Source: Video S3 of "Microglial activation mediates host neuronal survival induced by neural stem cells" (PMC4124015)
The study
The authors culture 250 µm brain slices from adult ICR mice on a membrane, with or without mouse embryonic neural stem cells in the compartment below, and examine neuronal viability and the behaviour of the slice's own microglia.

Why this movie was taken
Microglia in live slices were stained with Alexa Fluor-IB4 and imaged by confocal microscopy (20× objective, stacks of about 10 sections every 5 min for 4 h, 35°C). Individual cells were then sorted into motility classes (immotile, motile, locomotory); this is one of three single-cell example tracks. The figure legend indicates that the cell comes from a slice co-cultured with neural stem cells. It is a single-panel 3D rendering made in IMARIS, with a grid box, a pale sphere and a coloured track line rather than raw fluorescence. The paper does not explain the sphere or line colours; they probably mark the cell's position and time. Scale bar 30 µm. The printed clock starts at zero but shows an impossible value in the last frame, so it is unreliable.

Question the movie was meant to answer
Does the body of this microglial cell change position during the recording, and if so how far and along what path?

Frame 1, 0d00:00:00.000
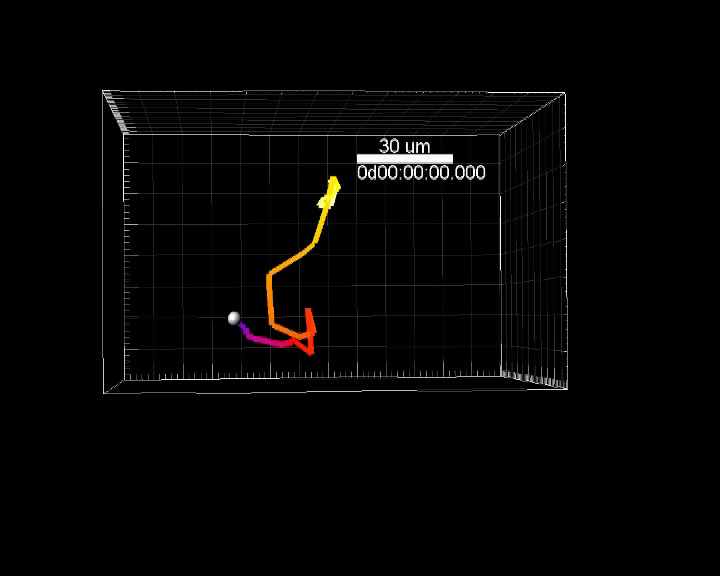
The system is a single microglial cell, a resident immune cell of the brain, in a living slice of adult mouse cortex or other brain tissue. It was labelled with IB4, a lectin that binds galactose-containing sugars on the microglial surface. In intact brain, microglia usually keep their cell bodies in place and survey nearby tissue with fine, actin-driven processes. Injury can change this: slicing damages cells, which release signals such as ATP, and activated microglia may then retract processes and crawl. Here neural stem cells probably lie below the membrane, where secreted factors could reach the slice without contact. The recording asks whether this cell body travels.

At clock zero, the sphere, probably the cell's position, sits at one end of a track that appears already drawn for the whole recording. If so, the cell is about to leave its starting site and end roughly 50 µm away, several cell-body widths, after a bent path of more than 100 µm in this projection. Sharp reversals partway and a tight cluster at the far end suggest wandering and local pausing rather than a direct run. No movement has yet been seen, and the rendering hides the cell's shape, processes and activation state, as well as any cue steering it.

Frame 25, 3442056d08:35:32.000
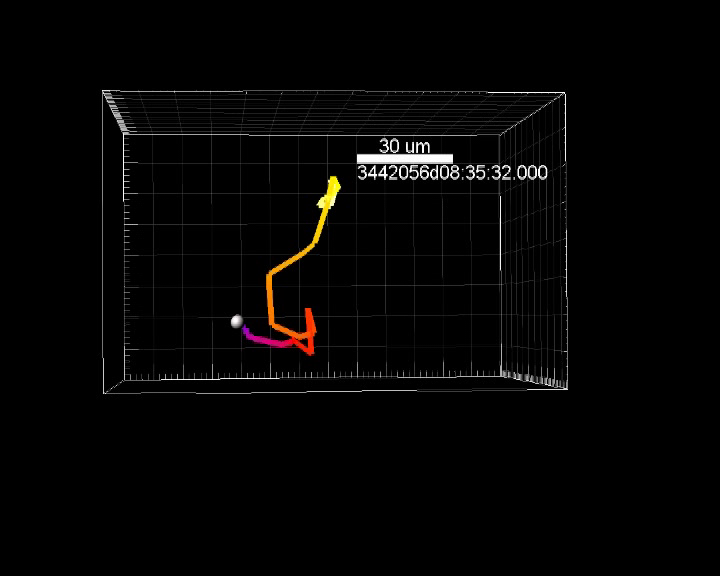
The microglial cell has shifted its tracked position by only about 1.5 µm, a small fraction of a cell-body width, so it has barely left its starting site. The sphere makes one small step along the start of the drawn track; the clock does not advance while it then holds, so the hold is one displayed time point and not a pause by the cell. This supports the earlier reading that the sphere marks the cell's current position and the line its coming path.

The stated protocol is one stack every 5 min, but the readable clocks of the study's sister recordings advance about 9-10 min per time point. At that pace the projected speed here is about 0.15 µm/min; a 5 min interval would double it. Crawling by a microglial cell generally requires actin-driven protrusion at the front and actomyosin contraction that brings the body forward, and this could be the start of that cycle. A shift this small could equally come from slice drift, which averages about 1 µm per time point in the sister raw-fluorescence recordings, or from processes moving the centre of the IB4 signal, or from tracking error. Locomotion of the body is therefore not yet shown; that depends on whether the cell goes on to cover the longer stretches ahead.

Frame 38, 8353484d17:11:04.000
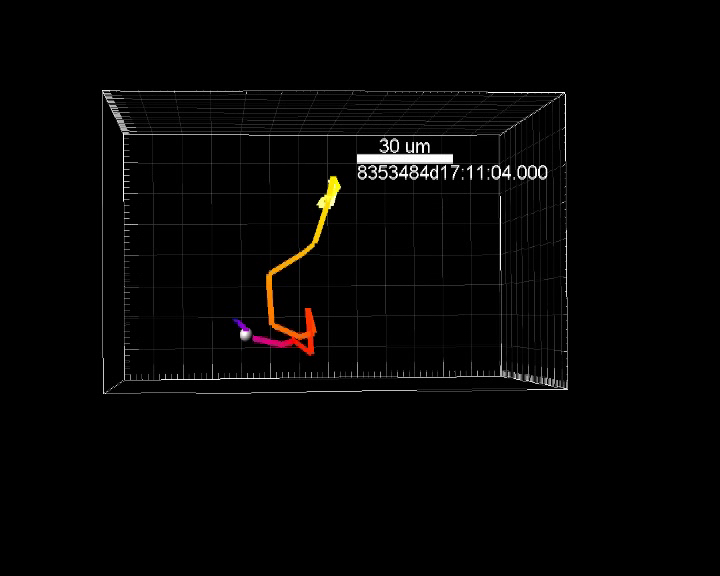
The microglial cell is continuing away from its starting site, adding about 5 µm in two successive steps of roughly 3 and 2 µm, with a turn of nearly 50° between them. It now lies some 6 µm from where it began, approaching one cell-body width, with travelled track behind it. At 9-10 min per step, its projected speed is about 0.2-0.35 µm/min, faster than the first step.

Three moves away from the start make random tracking error less likely and fit early body translocation, probably by actin-driven protrusion and actomyosin contraction. Slice drift or redistribution of IB4-stained processes could still contribute, because neither neighbouring cells nor cell shape are shown. Nothing here identifies a guiding cue or a stem-cell effect.

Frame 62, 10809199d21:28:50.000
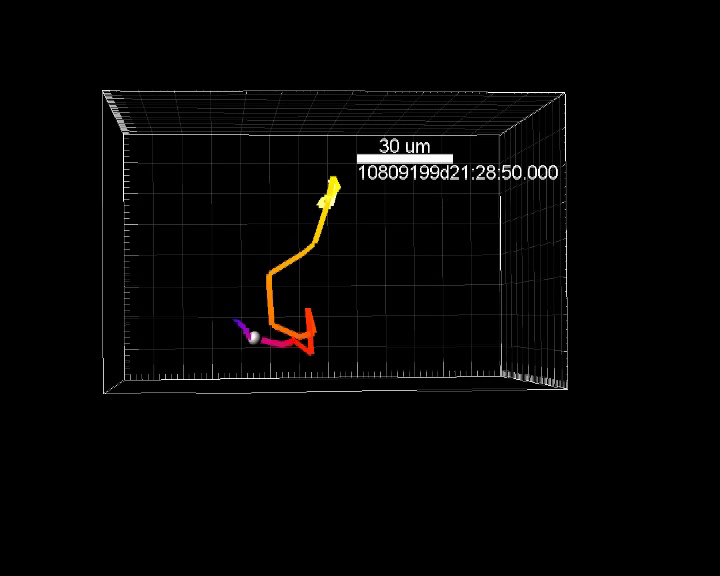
The microglial cell keeps advancing on a slightly zigzag course. It makes one further step of about 3 µm, swinging back across its previous turn to a heading roughly 30° from its net direction so far, and now lies about 8.5 µm from its starting site, close to one cell-body width. The clock advances by half as much as it did over the previous two steps, which fits one sampled time point. At 9-10 min per point, the projected speed is about 0.3 µm/min, within the earlier range.

Net displacement remains nearly as long as the path travelled, so the cell is moving persistently rather than jittering around one place. Persistence of this kind usually reflects stable front-rear polarity, with Rac-driven actin assembly at the front and Rho-driven myosin contraction behind. The turn could mean that a protrusion on one flank has taken over as the front, but no protrusion is visible here. Steady slice drift could still mimic this early run; the sharp reversals drawn ahead would be harder to explain that way.

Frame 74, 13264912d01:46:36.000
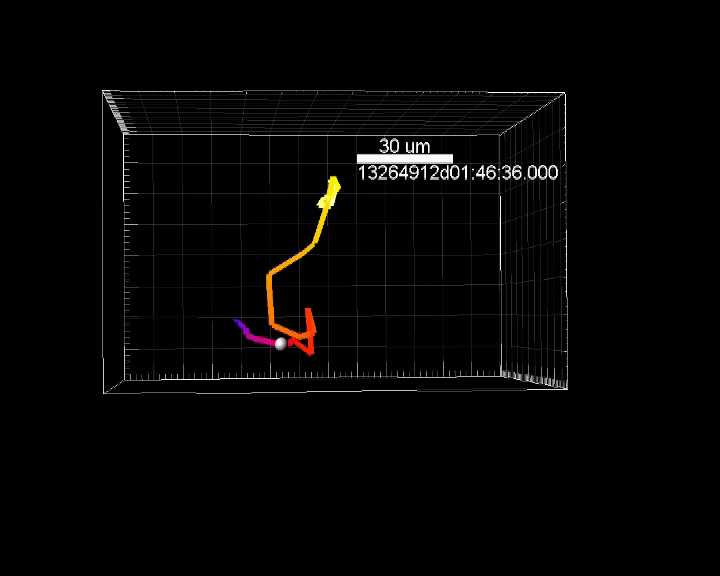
The microglial cell has sped up and made its largest single move so far, about 8.5 µm in one clock step. At 9-10 min per step that is about 0.9 µm/min in projection, roughly three times its earlier pace. It keeps the heading it took at the last turn and now lies about 16.5 µm from its start, clearly more than a cell-body width. Path length still nearly matches displacement, so the early run remains persistent.

Body translocation is now the likelier reading, since redistribution of stained processes would struggle to move the tracked position this far. In other work, mobile reactive microglia in adult slices average 13-19 µm/h and neonatal hippocampal microglia about 36 µm/h [PMC12782555], so roughly 50 µm/h in a single step is fast but plausible as a brief surge. Slow steps followed by a surge fit saltatory crawling: probably the front gains adhesion first, then myosin contraction releases the rear and pulls the body forward. The uneven pace argues against steady drift. A sudden slice shift is possible but none approaching this size occurs in the sister raw recordings; a tracking jump is the stronger rival, because IB4-stained neighbours there lie only about 10 µm apart.

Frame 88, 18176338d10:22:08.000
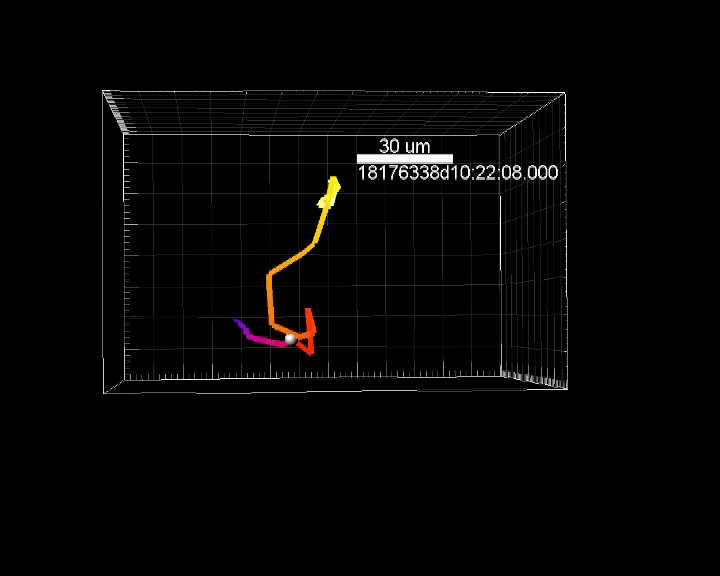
The microglial cell has nearly stalled after its surge. It first moves about 3.5 µm further along roughly the same heading, then shifts only about 1 µm in the next clock step, sideways to its course. At 9-10 min per step, projected speed falls from about 0.9 to 0.4 and then 0.1 µm/min. The cell body now lies about 18-19 µm from its start.

Surge followed by slowing strengthens the saltatory reading: the rear has probably caught up with the front, and the cell must build a new adherent protrusion before it can be pulled on again. Loss of front-rear polarity, competing protrusions or dense tissue ahead could also stall it, and movement in depth would be underestimated here. The last shift is too small to count as a real turn. The position has not snapped back, which argues against a momentary tracking error in the surge, though a lasting slice shift or tracking switch remains possible.

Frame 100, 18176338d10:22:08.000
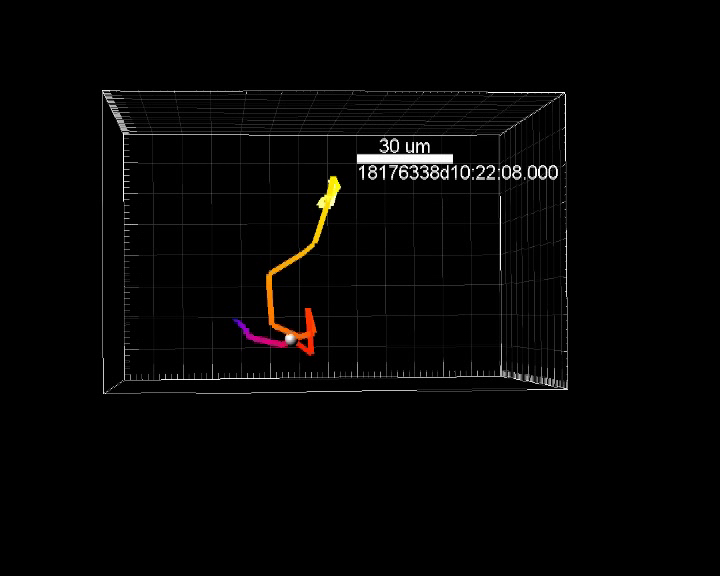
The microglial cell does not change position here, still about 18 µm from its starting site. Because the clock has not advanced either, this is almost certainly the same sampled time point shown for longer, so it adds no evidence that the cell is pausing. The near-stall therefore still rests on the single preceding step of about 1 µm, and whether the cell is rebuilding a leading protrusion or has lost its front-rear polarity remains open.

The next sampled positions should help: the path drawn just ahead bends and doubles back sharply, so if the cell follows it, the persistent run will give way to local reorientation.

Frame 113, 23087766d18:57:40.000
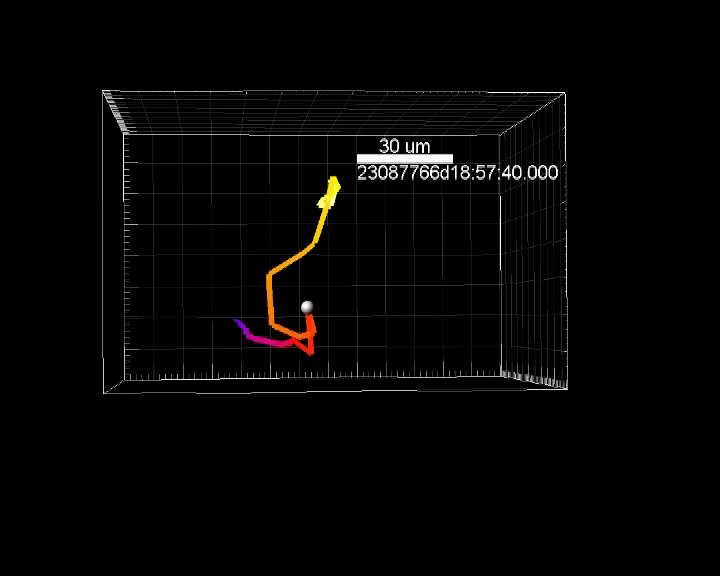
The microglial cell has broken out of its near-stall and sharply reoriented. It first moves about 7.5 µm onward and to one side, reaching about 26 µm from its start, then turns through roughly 130° and covers about 13.5 µm in the next clock step, its largest move yet. At 9-10 min per step these are about 0.8 and 1.4 µm/min in projection. The turn leaves it only about 23 µm from its start after some 44 µm of path, so the persistent run has ended.

The stall was therefore brief, and the cell can repolarise within one or two sampling intervals. Probably a side process became the new front, with Rac-driven actin assembly there while the old front lost adhesion; a changed local ATP gradient or an obstacle could prompt this, but neither is visible.

The reversal rules out steady drift as the whole explanation. The last jump is unusually fast, however, so a process pulling on the IB4 centroid or a tracking switch to another stained cell remains possible, the latter because the jump is about the spacing between IB4-stained cells in the sister recordings.

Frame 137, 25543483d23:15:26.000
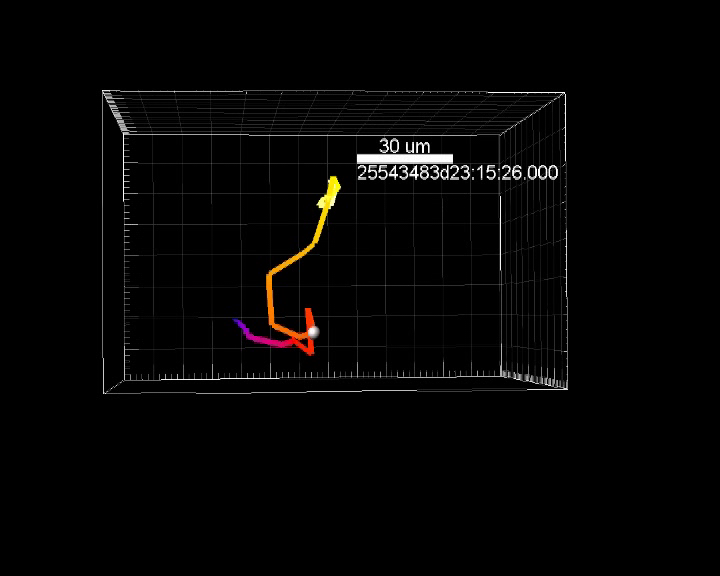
The microglial cell, or at least its tracked centre, has almost exactly reversed, giving back just over half of its last jump. It moves about 7.5 µm in one clock step, turning through roughly 170°, and stops about 6 µm from where that jump began. At 9-10 min per step this is about 0.8 µm/min in projection. After some 51 µm of path it lies only about 25 µm from its start, so it is now going back and forth rather than progressing.

An out-and-back move fits a cell whose competing fronts take turns pulling the body, or a large process that extended and then partly retracted, carrying the IB4 centre with it. The process explanation is the weaker one if this cell resembles those in the sister co-cultured slice, where IB4-stained cells are mostly compact, about 9 µm wide and without long visible processes. A brief tracking error is also possible, though the return is incomplete; a lasting slice shift is less likely. The previous note's inference of rapid repolarisation is therefore weaker: the jump may not have been full body translocation.

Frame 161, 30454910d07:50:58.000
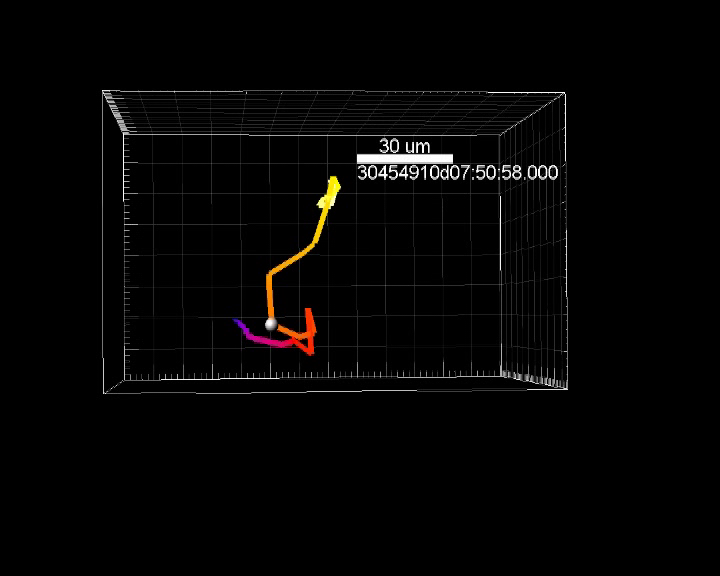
The microglial cell has turned away from its back-and-forth line and is heading back toward its starting site. It turns through roughly 90°, moves about 5 µm, then about 9 µm in the next clock step, or roughly 0.5 and 1 µm/min at 9-10 min per step. It now lies only about 12 µm from its start after some 65 µm of path, so most travel so far has cancelled out.

Two moves in broadly the same direction suggest that polarity has settled again, probably with one front winning over its competitors. The return runs within about 6 µm of the outward path, so the cell may be reusing a permissive route, perhaps along a vessel or a loosened gap, though neither is visible.

The last step is close in size and nearly opposite in direction to the earlier surge, so a tracking switch between two stained cells, or less likely a reversible slice shift, could explain both. Local searching fits better than sustained directed migration so far.

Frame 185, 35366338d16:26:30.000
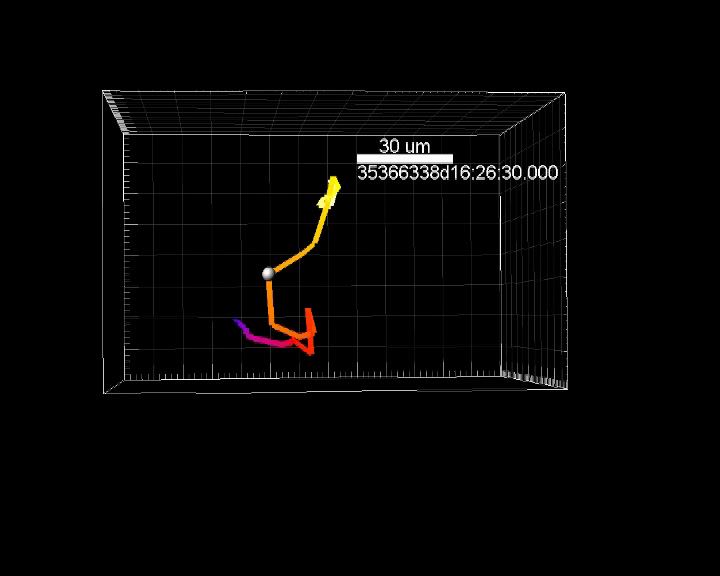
The microglial cell abandons its return and strikes out into tissue it has not crossed before. It turns roughly 65°, moves about 11 µm in one clock step, then about 4 µm in the next along almost the same heading, or about 1.2 and 0.4 µm/min at 9-10 min per step. It now lies about 17 µm from its start after some 80 µm of path.

Fast-then-slow movement again fits saltatory crawling: probably a new front formed on one flank, and myosin contraction drew the body toward it before the advance slowed. The cause of the turn is not visible; an attractant gradient, an obstacle or spontaneous repolarisation could each produce it.

The new course weakens my suggestions that the cell was reusing a route home or that a slice shift was simply reversing. The second step continues the first, favouring body translocation over a brief tracking error, though a lasting tracking switch could still inflate the 11 µm step.

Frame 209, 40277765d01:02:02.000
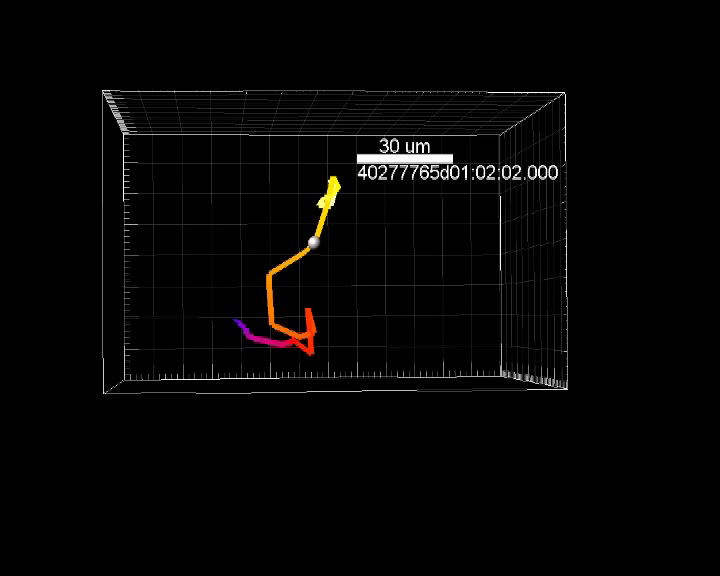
The microglial cell is now travelling through the tissue: two more moves carry it to about 33 µm from its start, its farthest point yet, after some 97 µm of path. It turns roughly 60° and covers about 12.5 µm in one clock step, then about 4.5 µm in the next while bending slightly back toward its previous heading. At 9-10 min per step these are about 1.3 and 0.5 µm/min in projection.

This repeats the previous fast-then-slow pair, as expected if a new protrusion grips, myosin contraction pulls the body up to it, and the next front must then form. Two pairs do not establish a rhythm.

The last four steps gain about 27 µm over 32 µm of path, so my view that local searching fits best no longer holds for this stretch. Process movement alone could hardly shift the IB4 centre so far, and repeated slice shifts are unlikely; a tracking switch remains possible. Persistence alone does not show chemotaxis or a stem-cell effect.

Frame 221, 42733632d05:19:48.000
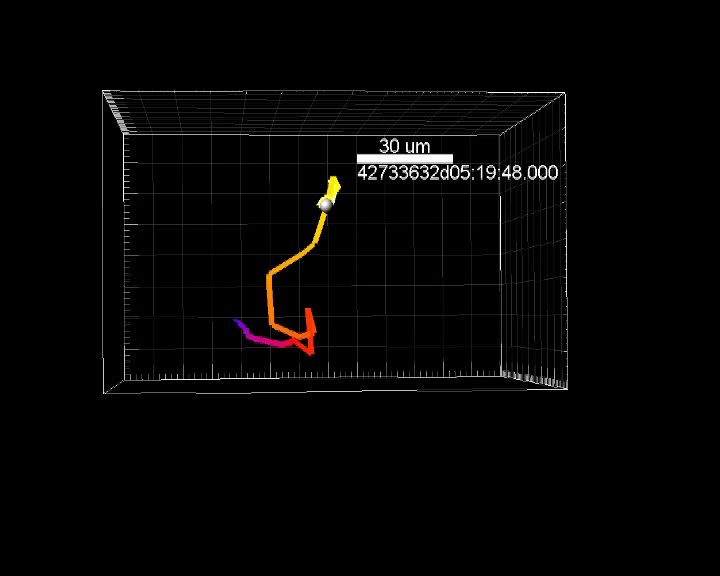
The microglial cell continues its directed run with another long stride, about 11.5 µm in one clock step, or roughly 1.2 µm/min at 9-10 min per step. It turns only about 30° and reaches about 44 µm from its start, several cell-body widths, after some 109 µm of path. The last five steps cover about 39 µm net over 43 µm of path, so front-rear polarity has probably persisted since the cell left the tangled early region.

This is the third stride of about 11-12.5 µm, with shorter moves between them. That strengthens the saltatory reading of a front gripping, then myosin drawing the body forward. Contact could also set the pauses: in prion-infected brain slices, mobile reactive microglia send their bodies along a process, stop against a neuron, then move on [PMC12782555]; no neurons are shown here. Uneven acquisition timing or tracking switches could also create such alternation. Body translocation remains the best explanation.

The cell now reaches the edge of the compact final cluster. If it follows that path, sustained travel will give way to local movement, but no arrest or target is visible yet.

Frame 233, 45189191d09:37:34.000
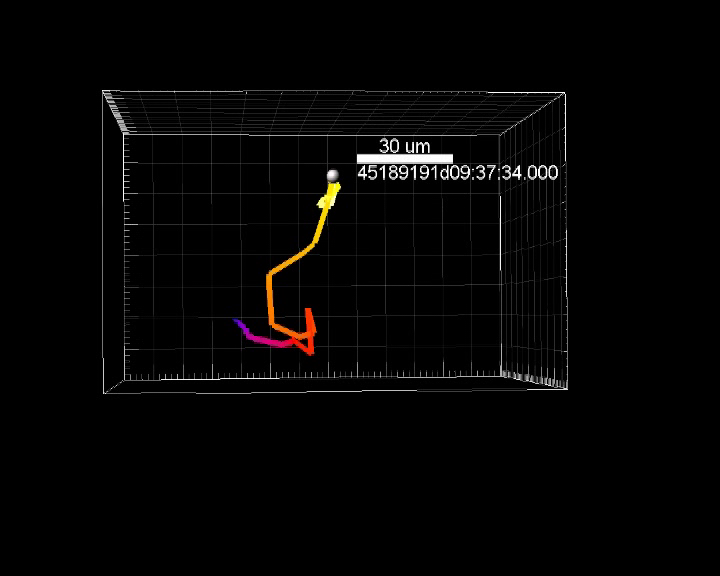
The microglial cell keeps its polarity for another long stride, about 9 µm in one clock step, or roughly 0.9 µm/min at 9-10 min per step. It turns by only a few degrees and reaches about 52 µm from its start, its farthest point yet, after some 118 µm of path. The last six steps gain about 48 µm over 52 µm, so body translocation remains the best explanation, though a tracking switch could inflate any single stride.

Two long strides in a row weaken my idea of regular alternation between fast and slow steps. Perhaps the front is now building grip as quickly as myosin brings up the rear, or the tissue here resists less; neither is visible.

The cell also crossed the final cluster rather than settling at its near edge. The cluster's remaining path now lies mostly behind it, so if it follows that, it must turn back; no reversal, arrest or target has yet been seen.

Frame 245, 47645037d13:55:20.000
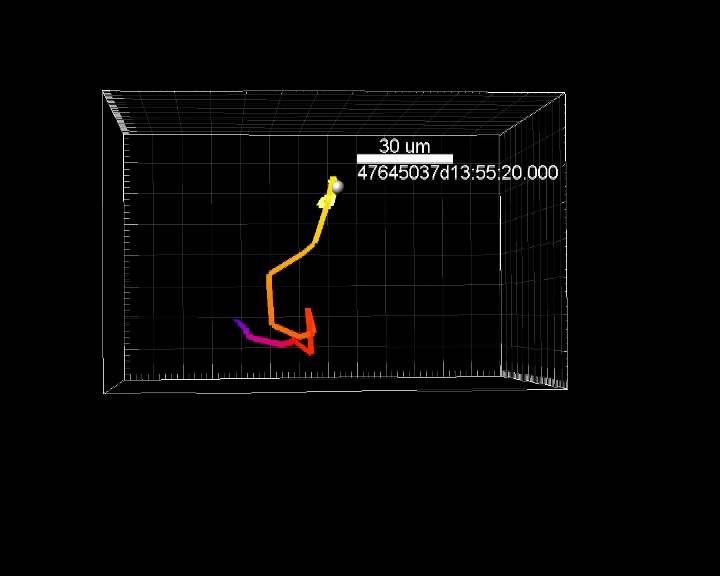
The microglial cell's outward run has broken off: its tracked centre turns back through roughly 140° and moves about 3.5 µm in one clock step, or about 0.4 µm/min at 9-10 min per step, less than half the pace of the last stride. It now lies about 50 µm from its start after some 121 µm of path, so nearly all of the ground gained is kept.

The turn back into the final cluster that the drawn path predicted has begun. Probably the leading front lost grip or retracted and a flank process began to compete, as the line runs beside the outgoing path rather than along it. Reaching a local target or denser tissue could also end a run, but neither is visible.

Because the shift is less than a cell-body width, process retraction moving the IB4 centre, or a small slice shift, could explain it without the body reversing. One step does not show arrest; continued small moves nearby would support settling or local searching.

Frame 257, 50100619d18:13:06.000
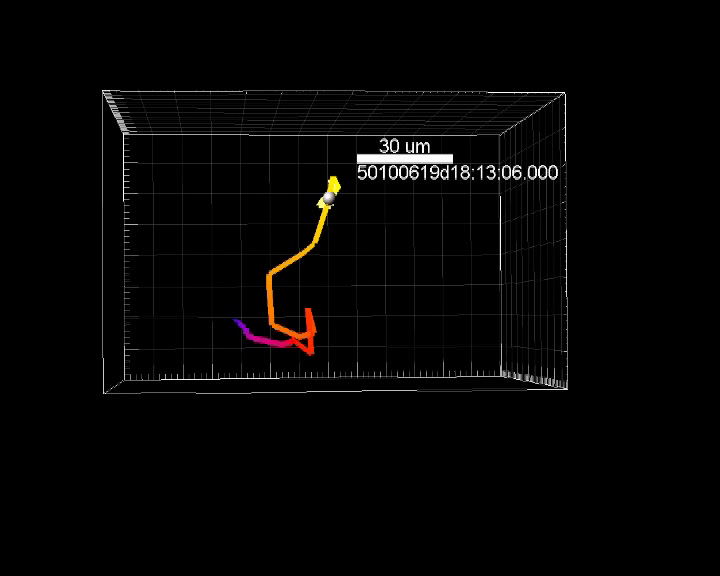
The microglial cell is still retreating from its farthest point, now at a slow pace and without the long strides of the outward run. Its tracked centre turns through roughly 65° and moves about 4 µm in one clock step, or about 0.4 µm/min at 9-10 min per step. It now lies about 46 µm from its start after some 125 µm of path.

Two slow backward moves leave it about 6.5 µm short of its farthest point, so the break in the run is more than a single-step fluctuation. Probably the cell has lost its dominant front and weaker, competing protrusions now pull the body in changing directions. The retreat is still no more than about a cell-body width, however, so a long leading process retracting over two intervals could also move the IB4 centre this far.

The cell has come back onto its outgoing line, so the sideways offset I linked to a flank process did not last. This fits the start of local searching or settling, but a target, an obstacle or true arrest has not been shown.

